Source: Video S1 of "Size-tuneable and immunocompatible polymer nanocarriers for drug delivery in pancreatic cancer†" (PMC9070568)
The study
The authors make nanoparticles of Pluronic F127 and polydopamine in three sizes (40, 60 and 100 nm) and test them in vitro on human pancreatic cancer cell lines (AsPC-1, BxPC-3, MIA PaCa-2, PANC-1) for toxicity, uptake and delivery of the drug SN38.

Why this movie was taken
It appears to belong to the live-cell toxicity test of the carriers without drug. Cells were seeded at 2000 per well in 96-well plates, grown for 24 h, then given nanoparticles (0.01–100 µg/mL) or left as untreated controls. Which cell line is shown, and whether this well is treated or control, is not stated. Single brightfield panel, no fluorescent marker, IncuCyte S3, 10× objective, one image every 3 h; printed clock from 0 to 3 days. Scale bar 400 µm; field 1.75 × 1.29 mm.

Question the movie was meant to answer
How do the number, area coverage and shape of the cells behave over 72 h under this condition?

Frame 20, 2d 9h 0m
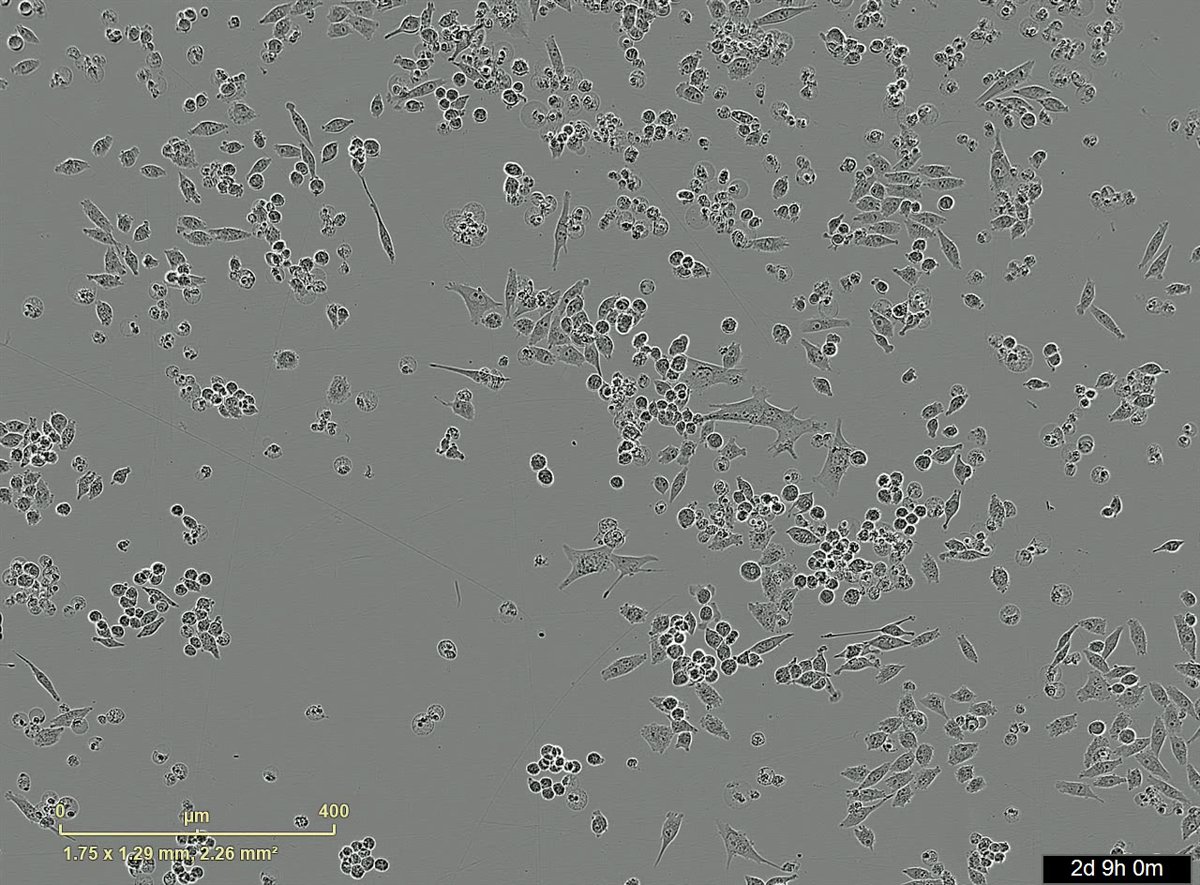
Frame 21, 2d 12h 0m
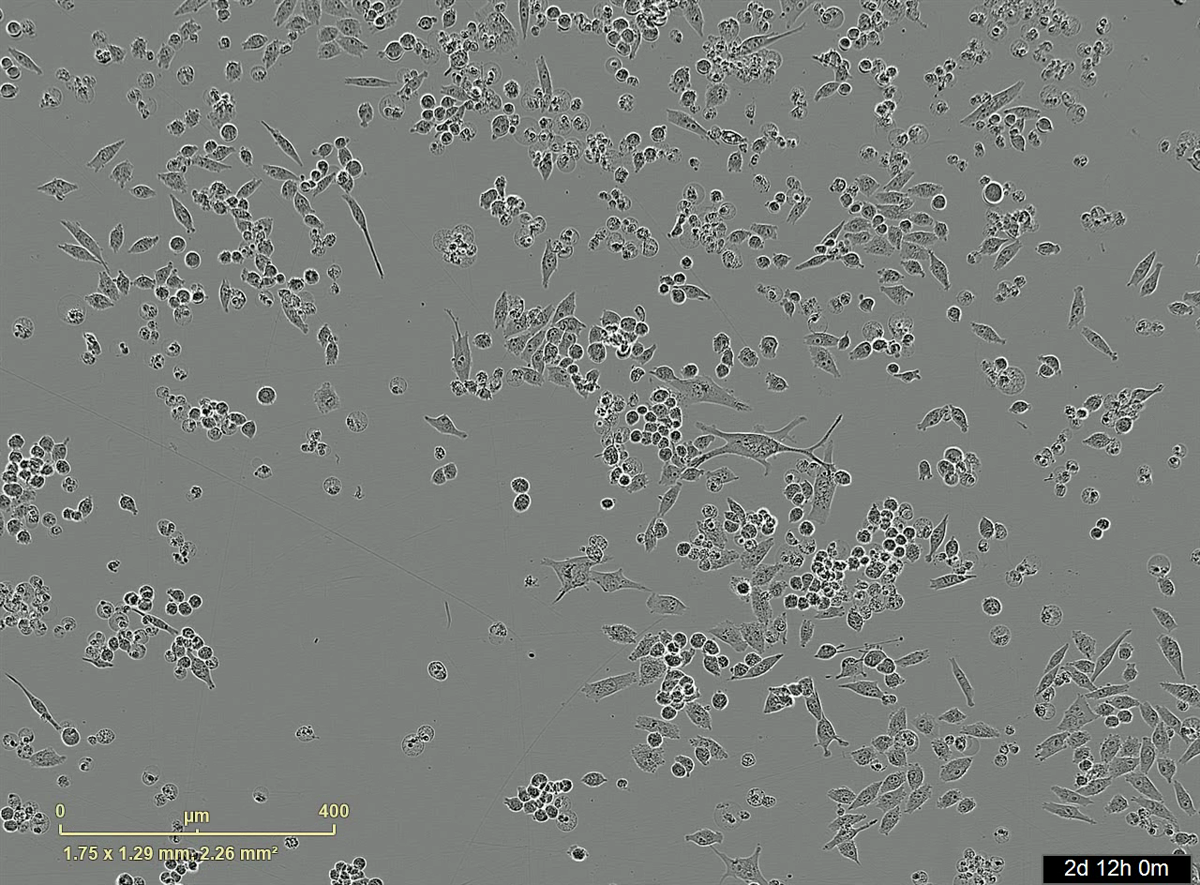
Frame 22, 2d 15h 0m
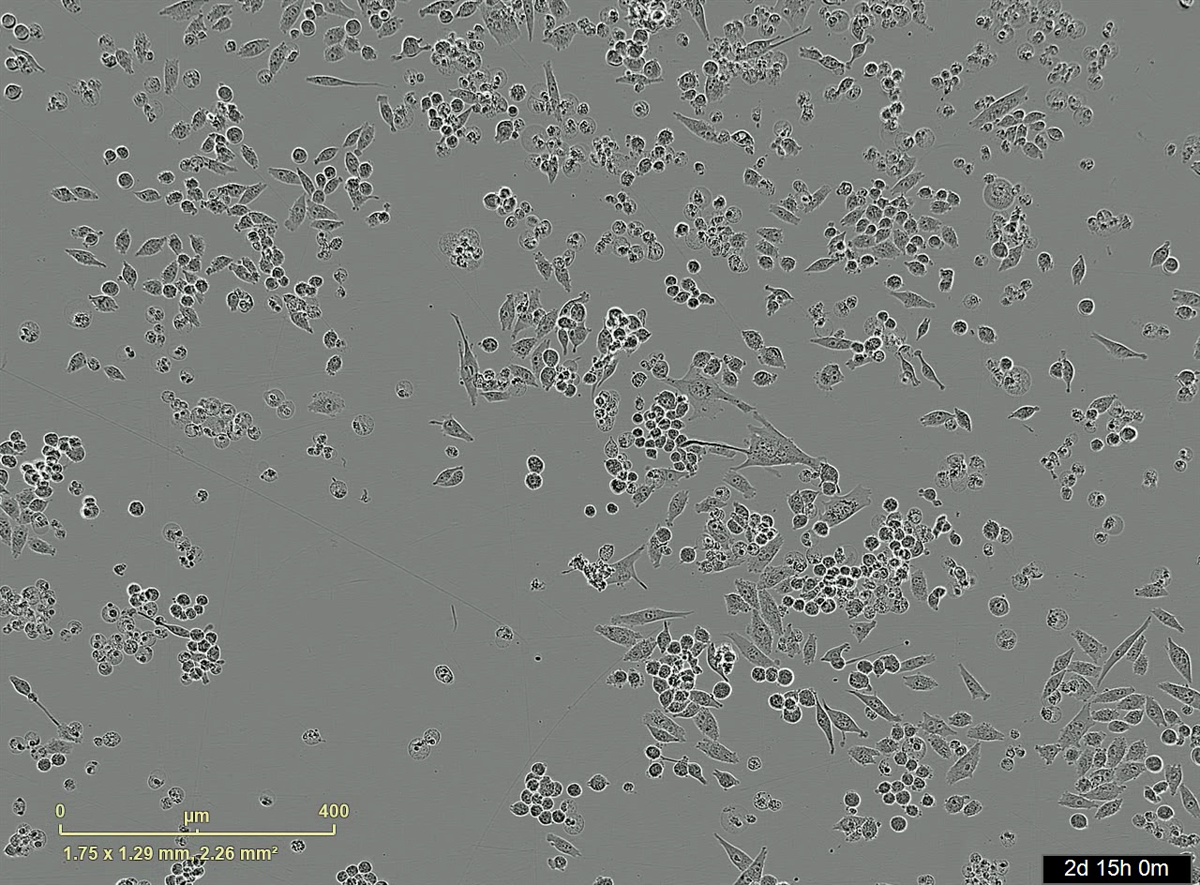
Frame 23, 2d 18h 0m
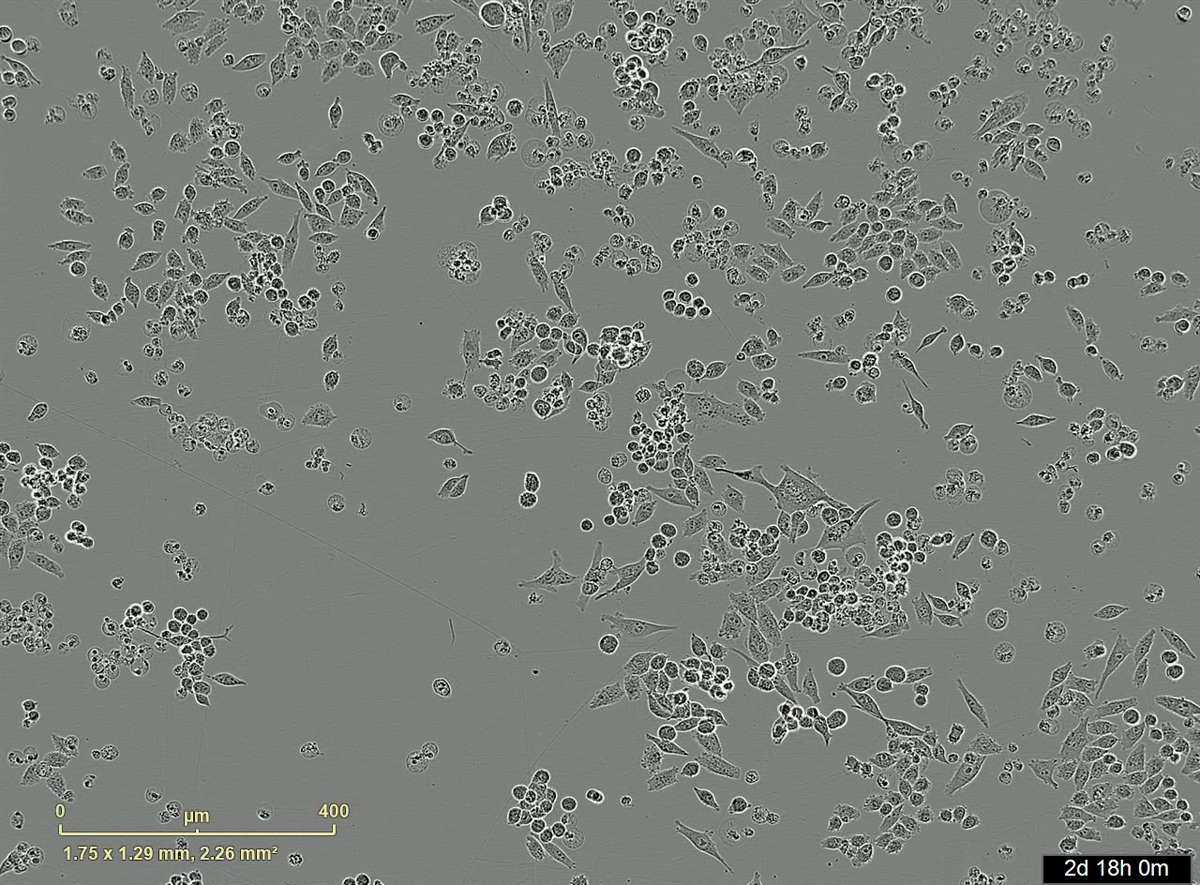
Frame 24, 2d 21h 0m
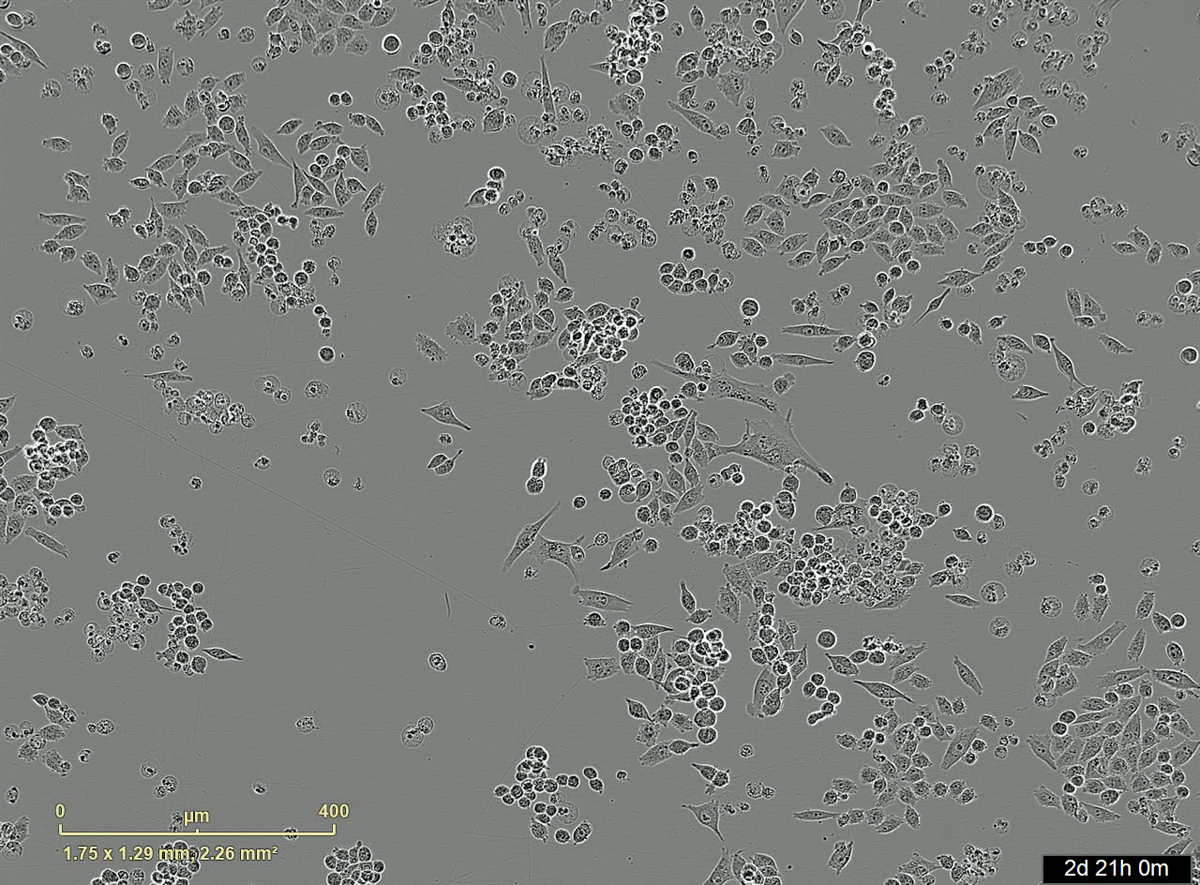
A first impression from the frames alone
A whole isolated colony appears to lyse within about 3 h, in the same window as half of a second, separate colony. Seen: the mid-left colony is still a bright, compact knot at 2d 9h and 2d 12h. By 2d 15h it is a flat, pale, granular patch with almost no refractile cells, and it stays that way to 3d 0h. It had some balloons from 1d 15h yet kept bright cells for nearly another day. The outer half of the separate lower-left colony also turns to balloons between 2d 9h and 2d 15h. Independent random deaths would spread out in time. Inference: one colony could die together through contact spread or leaked contents, shared lineage or cell-cycle phase, or a local limit on crowded round cells. Near-coincidence in two unconnected colonies also allows a medium-wide trigger near day 2.5, with some colonies more sensitive. The notes describe the lower-left event but not this near-complete loss.

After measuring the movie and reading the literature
Touching tumour cells swell and die together
In a pancreatic cancer cell culture recorded every three hours, all 8-10 remaining live cells of one small cluster swelled into pale ghosts within a single interval, and smaller, slower or partial group deaths occurred in five other places in that movie and in one place in a second movie.

The cause of this death is untested: there is no death dye, inhibitor, lineage record or identified untreated well, and 3 h sampling hides the order of events. What is seen is clear. In the mid-left cluster, old ghosts are present from frame 14 while refractile cells build up beside them. By eye 8-10 refractile cells remain in frames 20-21 and none in frame 22; the ghosts then stay put. Scratches and neighbours stay sharp, so focus and drift do not explain it. A lone round cell 75 µm away becomes two ghosts in the same interval. In the lower-left colony the left half swells over frames 20-22, starting one interval earlier, and the right half survives. The first reader's observation holds.

The interpretation is partly supported. There is no field-wide burst near day 2.5, which argues against a medium-wide trigger. Of six clusters inspected in main, three lose all refractile cells in one interval, but only one has more than about four cells; three are partial or slower. In s003, one of three inspected clusters dies as a group. Live area 44-95 µm from a fresh death dies at 7.9% per two intervals against 2.8% round random live points, and at 4.4% against 1.6% in s003. This survives removal of the flagged colonies.

Several measurements limit the claim. The local excess lasts at least three intervals either way, and main shows no peak at zero lag; s003 does. Against the field mean, instead of random points, the excess is only about twofold. Hazard is raised near old ghosts too, which could suggest leakage but is confounded by region. Half the automatic dating of the mid-left cluster falls in an inflated last bin. So much of the clustering is lasting patchiness with occasional tight bursts.

Leakage alone seems insufficient, since live cells sat against ghosts for about 21 h. Shared lineage or state, or a short-range signal, fits best by inference. Contact spread of ferroptosis is known (PMC11947162), and trigger waves would be fast enough (PMC11639682), but those cells were deliberately induced. Only the apparently spontaneous setting is left as new.

The passages read report no change in morphology or density and plot confluence and MTS; Fig. S12 was read by caption only. Nothing here shows carrier toxicity. Imaging every 5-10 min with a membrane dye, lineage tracking and ferroptosis inhibitors in untreated wells would decide.

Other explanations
1) Medium-wide trigger near day 2.5: about 7%. For: mid-left, lower-left, the isolated cell and (965,465) fall in frames 20-22. Against: no field burst; group deaths at frames 11-18 too; onset differs by one interval between the two colonies.
2) Leaked contents from dead cells alone: about 10%. For: hazard 10-35 px from ghosts at least three intervals old is 6.8% against 0.9% far away (s003 3.5 against 1.2%), but confounded by region and density. Against: mid-left live cells sat against ghosts for about 21 h; the right half of lower-left survived beside ghosts.
3) Contact-borne wave in primed cells (ferroptosis or other regulated necrosis): about 25%. For: touching cells swell; lower-left order runs inward; a pair beside the left-edge cluster dies one interval later. Against: no dye or inhibitor, 3 h steps cannot order the deaths, and lag 0 is not a peak in main.
4) Lineage or shared cell-cycle state: about 40%. For: mid-left cells build up in place; the isolated round cell appears to become two ghosts (division not seen). Against: no lineage was tracked.
5) Particles or a local toxic deposit: about 5%; none visible, treatment unknown.
6) Artefact of focus, drift or splice: under 3%; pixel statistics can still count attached debris.
Remainder about 10%: mixed or unknown.

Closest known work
Nearest: PMC11947162 (opened, passages): ferroptosis passes to touching neighbours through plasma membranes, with ballooning. Same: local, contact-scale lytic death. Differs: there induced by light-driven GPX4 loss and identified chemically; here no known inducer and the mechanism is unknown.
PMC11639682 (opened, passages): ferroptotic ROS trigger waves at about 5.5 µm/min over at least 5 mm. At that speed a 100 µm cluster would die within one frame (inference). Differs: erastin-treated cells, and cells without erastin showed no ROS rise; here death is at cluster scale.
PMC13503882 (opened, passages): review of ferroptotic spread, including short-range contact.
PMC6039982 (not opened, abstract): pedigree correlations in toxin-exposed A549 cells; supports the lineage rival.
PMC6994697 (not opened, abstract): label-free recognition of lytic death.
Left as new: only the setting, apparently spontaneous cluster-scale lysis in a pancreatic cancer culture with no stated inducer. Six searches found no such report, on titles and abstracts only.

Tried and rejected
Consecutive-frame static fraction does not date deaths; replaced by the onset map, whose last bin is inflated. A field burst at frames 20-22: not found. Hazard near old ghosts as proof of contagion: rejected, confounded by region and density. Synchrony as a field-wide rule: not upheld in main by the lag test. Group death in all inspected s003 clusters: only 1 of 3. Matching movies to Fig. 3 panels by eye failed. One script failed. Lineage tracking, a count of surviving clusters and a death-time shuffle within clusters were not done.

